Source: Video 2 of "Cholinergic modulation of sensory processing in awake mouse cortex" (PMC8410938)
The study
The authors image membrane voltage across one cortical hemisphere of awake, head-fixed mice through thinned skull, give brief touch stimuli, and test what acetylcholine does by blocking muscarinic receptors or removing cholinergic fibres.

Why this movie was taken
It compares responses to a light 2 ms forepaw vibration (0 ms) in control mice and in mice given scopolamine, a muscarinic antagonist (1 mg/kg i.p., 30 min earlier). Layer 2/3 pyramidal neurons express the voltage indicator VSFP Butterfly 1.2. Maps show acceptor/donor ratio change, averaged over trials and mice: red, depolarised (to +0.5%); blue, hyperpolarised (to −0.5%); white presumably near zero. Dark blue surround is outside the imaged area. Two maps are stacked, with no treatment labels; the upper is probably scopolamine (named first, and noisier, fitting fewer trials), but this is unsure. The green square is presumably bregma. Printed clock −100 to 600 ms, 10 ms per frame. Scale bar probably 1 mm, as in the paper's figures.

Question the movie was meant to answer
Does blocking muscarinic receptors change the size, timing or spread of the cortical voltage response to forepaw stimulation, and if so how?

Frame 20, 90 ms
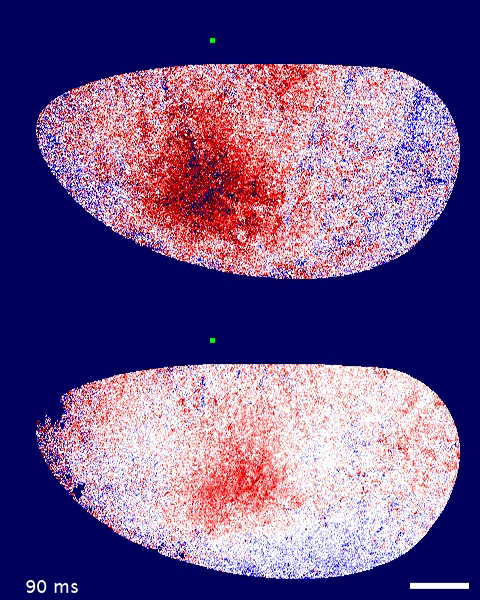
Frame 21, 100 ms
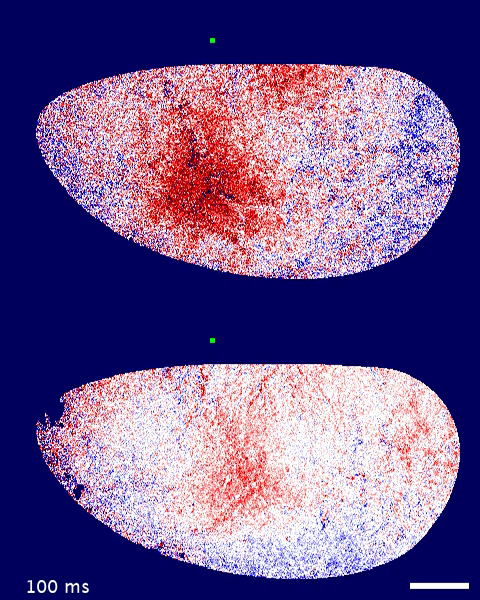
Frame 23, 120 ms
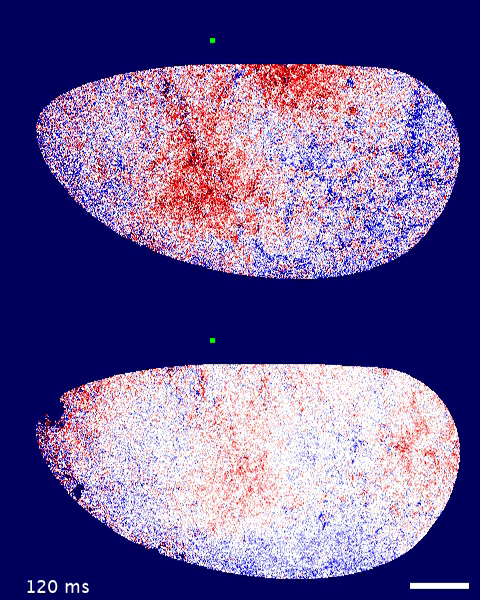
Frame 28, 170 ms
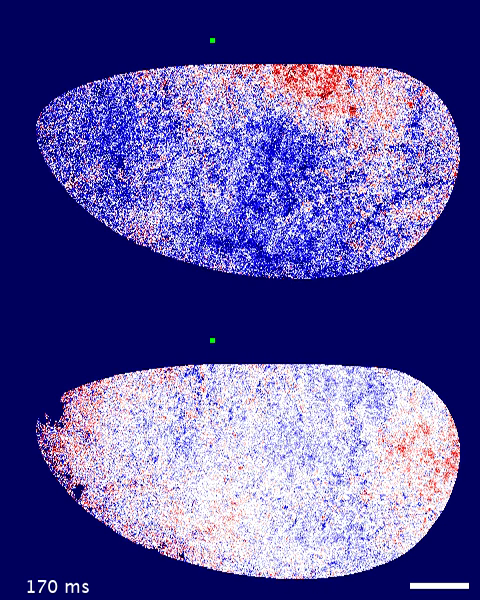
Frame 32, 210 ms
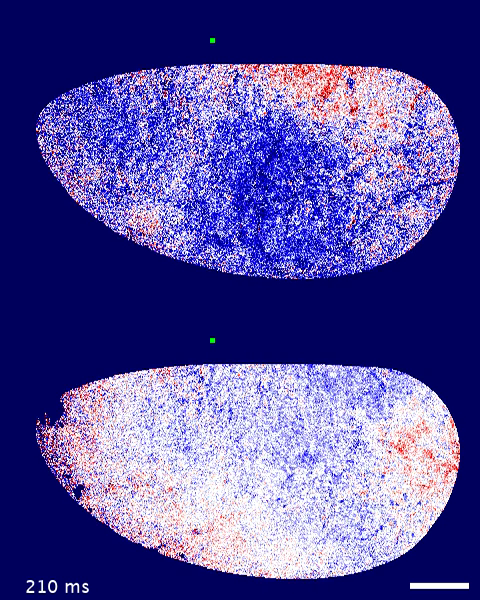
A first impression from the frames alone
An anterolateral-to-posteromedial sequence seems to run twice, about 300 ms apart, like two cycles of a roughly 3 Hz network rhythm. Seen: the forepaw area peaks near 70 ms and the posteromedial patch is strong by about 110-140 ms. After widespread hyperpolarisation (deepest about 200-220 ms), lateral frontal cortex peaks near 390 ms and the posteromedial patch is strong again at about 440-470 ms. Central cortex then turns more negative toward 600 ms. The anterior-to-posterior lag is therefore similar both times (several tens of ms), and so is the cycle length (about 300 ms). The notes discussed a shared rhythm only within the late phase and did not link it to the early sequence. Known: muscarinic antagonists increase slow EEG activity. Inference: touch may reset a slow frontal-retrosplenial rhythm, with the sensory response replacing the first frontal cycle. Two cycles in one noisy average are weak evidence, and the map also drifted before touch.

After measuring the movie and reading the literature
Two touch-locked waves: timing real, rhythm unproven
In one average of 17 scopolamine trials, frontal and then midline-posterior cortex depolarise twice, about 310 ms apart, but the two waves have different layouts, similar-sized drift is already present before touch, and the movie cannot show that touch reset a brain rhythm.

The test that would decide this, phase across single scopolamine trials with unstimulated drug trials, cannot be run on published data. What follows describes one average: 17 trials from six mice.

The reader's timings hold. Frontal cortex depolarises at 60-70 ms, hyperpolarises at 180-190 ms and depolarises again at 370-390 ms. The midline patch behind bregma, probably retrosplenial, follows at 110-140 ms and again at 440-460 ms. Moving the measuring regions leaves lags of 70 and 85 ms and intervals of 300 and 320 ms. The two-peak pattern occupies 73 of 169 bins in this map, 52 with both peaks positive. No other map of the five has a single bin of the latter kind.

But the second event does not repeat the first. The first centres on forepaw cortex, which has no positive second peak; the second centres on lateral frontal cortex. The maps barely correlate: 0.25 at 380 ms, -0.18 at 440 ms. Frontal and midline traces fit different frequencies, about 2.5 and 3.4 Hz.

Slow drift is also present before touch. Changes over 110 ms are as large then (0.32) as in several late windows (0.24-0.42), and several times those in other maps (0.06-0.09). The posteromedial area is already falling: 21 of 34 bins. Some of the posterior wave is therefore probably ongoing activity. Trial selection by response size could enlarge a late swing by roughly 15-50% in my simulation, but that simulation does not match forepaw cortex and is weak evidence. Breathing is another candidate: the one published quiet-trial motion trace has bumps about 300 ms apart.

Evidence against my reading matters too. The late frontal rebound is about five times the local pre-touch range, and a smaller one follows cholinergic lesion, so it is probably evoked. The paper reports it for motor cortex, "a much later depolarisation", and maps it at 350 ms. The same mice before drug show a weak posterior rise near 450 ms, so part of the second posterior wave, which no published map covers, may be touch-locked.

Related work describes 5-Hz retrosplenial oscillations, backward 3-6 Hz visual waves and rebound after cortical silence, none with touch and muscarinic block.

I conclude: an evoked response with frontal rebound, mixed with slow activity that few trials leave in place. Timing is seen; cause and muscarinic mechanism are untested. Reset of a shared 3 Hz rhythm is not excluded but unsupported.

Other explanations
1. Touch resets a shared rhythm of about 3 Hz (about 8%). For: intervals of 310-320 ms and lags of 70 and 85 ms. Against: 1 of 6 maps, different layouts and fitted frequencies, drift before touch; two cycles cannot establish a rhythm. Decisive test not possible here.
2. Evoked response with true late frontal and posterior rebound, no rhythm (about 15%). For: large frontal rebound; smaller one after cholinergic lesion, also a small late S1FL rise in Fig. 4f; rebound precedent in awake mice. Against: the driven area, S1FL, has no matching second peak.
3. Breathing, movement or blood signals (about 10%; may add to the others). For: the filter allows breathing; the one published quiet-trial motion trace has small bumps near 100 and 400 ms, about 300 ms apart, read by eye (Supp. Fig. 2b); vessel-like red streaks late in the map; donor and acceptor share small ripples. Against: one example trial, not stated to be scopolamine; movement gives widespread depolarisation peaking near 160 ms, unlike this pattern; the ratio suppresses common-mode signals. No donor and acceptor maps exist to test it for frontal or midline cortex.
4. Display or clipping artefact (about 2%): navy over-range pixels lie mainly in S1FL near its peak, not in the patches that carry the timing.

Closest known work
PMC8410938 (source; opened): the nearest. Same data; reports the hyperpolarisation and late M1 depolarisation. Left as new: the second midline-posterior wave at 440-460 ms and its lag, in one average.
PMC12894671 (opened, passages): voltage imaging in awake mice; spontaneous and visually evoked 5-Hz oscillations in V1 and retrosplenial cortex, increased by a 5-HT2A agonist, delay about 18 ms. Same: method and retrosplenial slow oscillation. Differs: vision, V1 partner, 5 Hz, serotonergic drug.
PMC9376099 (opened, passages): visually evoked 3-6 Hz waves flowing caudally in awake mice, with inter-trial phase coherence. Same: slow front-to-back evoked wave. Differs: vision, ECoG, 100 trials, no muscarinic block.
PMC10328504 (opened, passages): deep cortical stimulation in awake mice gives excitation, about 125 ms off period, rebound at 150-300 ms. Same: depolarise, silence, rebound. Differs: electrical stimulus, earlier rebound, no drug.

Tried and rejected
- Clipping as the source of the timing: rejected.
- ROI choice as the source of similar lags: rejected for the frontal-tip and midline pair.
- Second wave as a replay of the first: rejected.
- Repeat in other maps: 0 of 5.
- Drift before touch as negligible: rejected.
- Late frontal rebound as mere residue: not accepted, it is 4.5-5.4 times the local pre-touch range.
- Trial selection as sufficient cause: not shown; simulated effect is 15-50% and its shape does not match S1FL.
- Single principal mode for both frontal events: the largest component is early, a separate lateral frontal one is late.

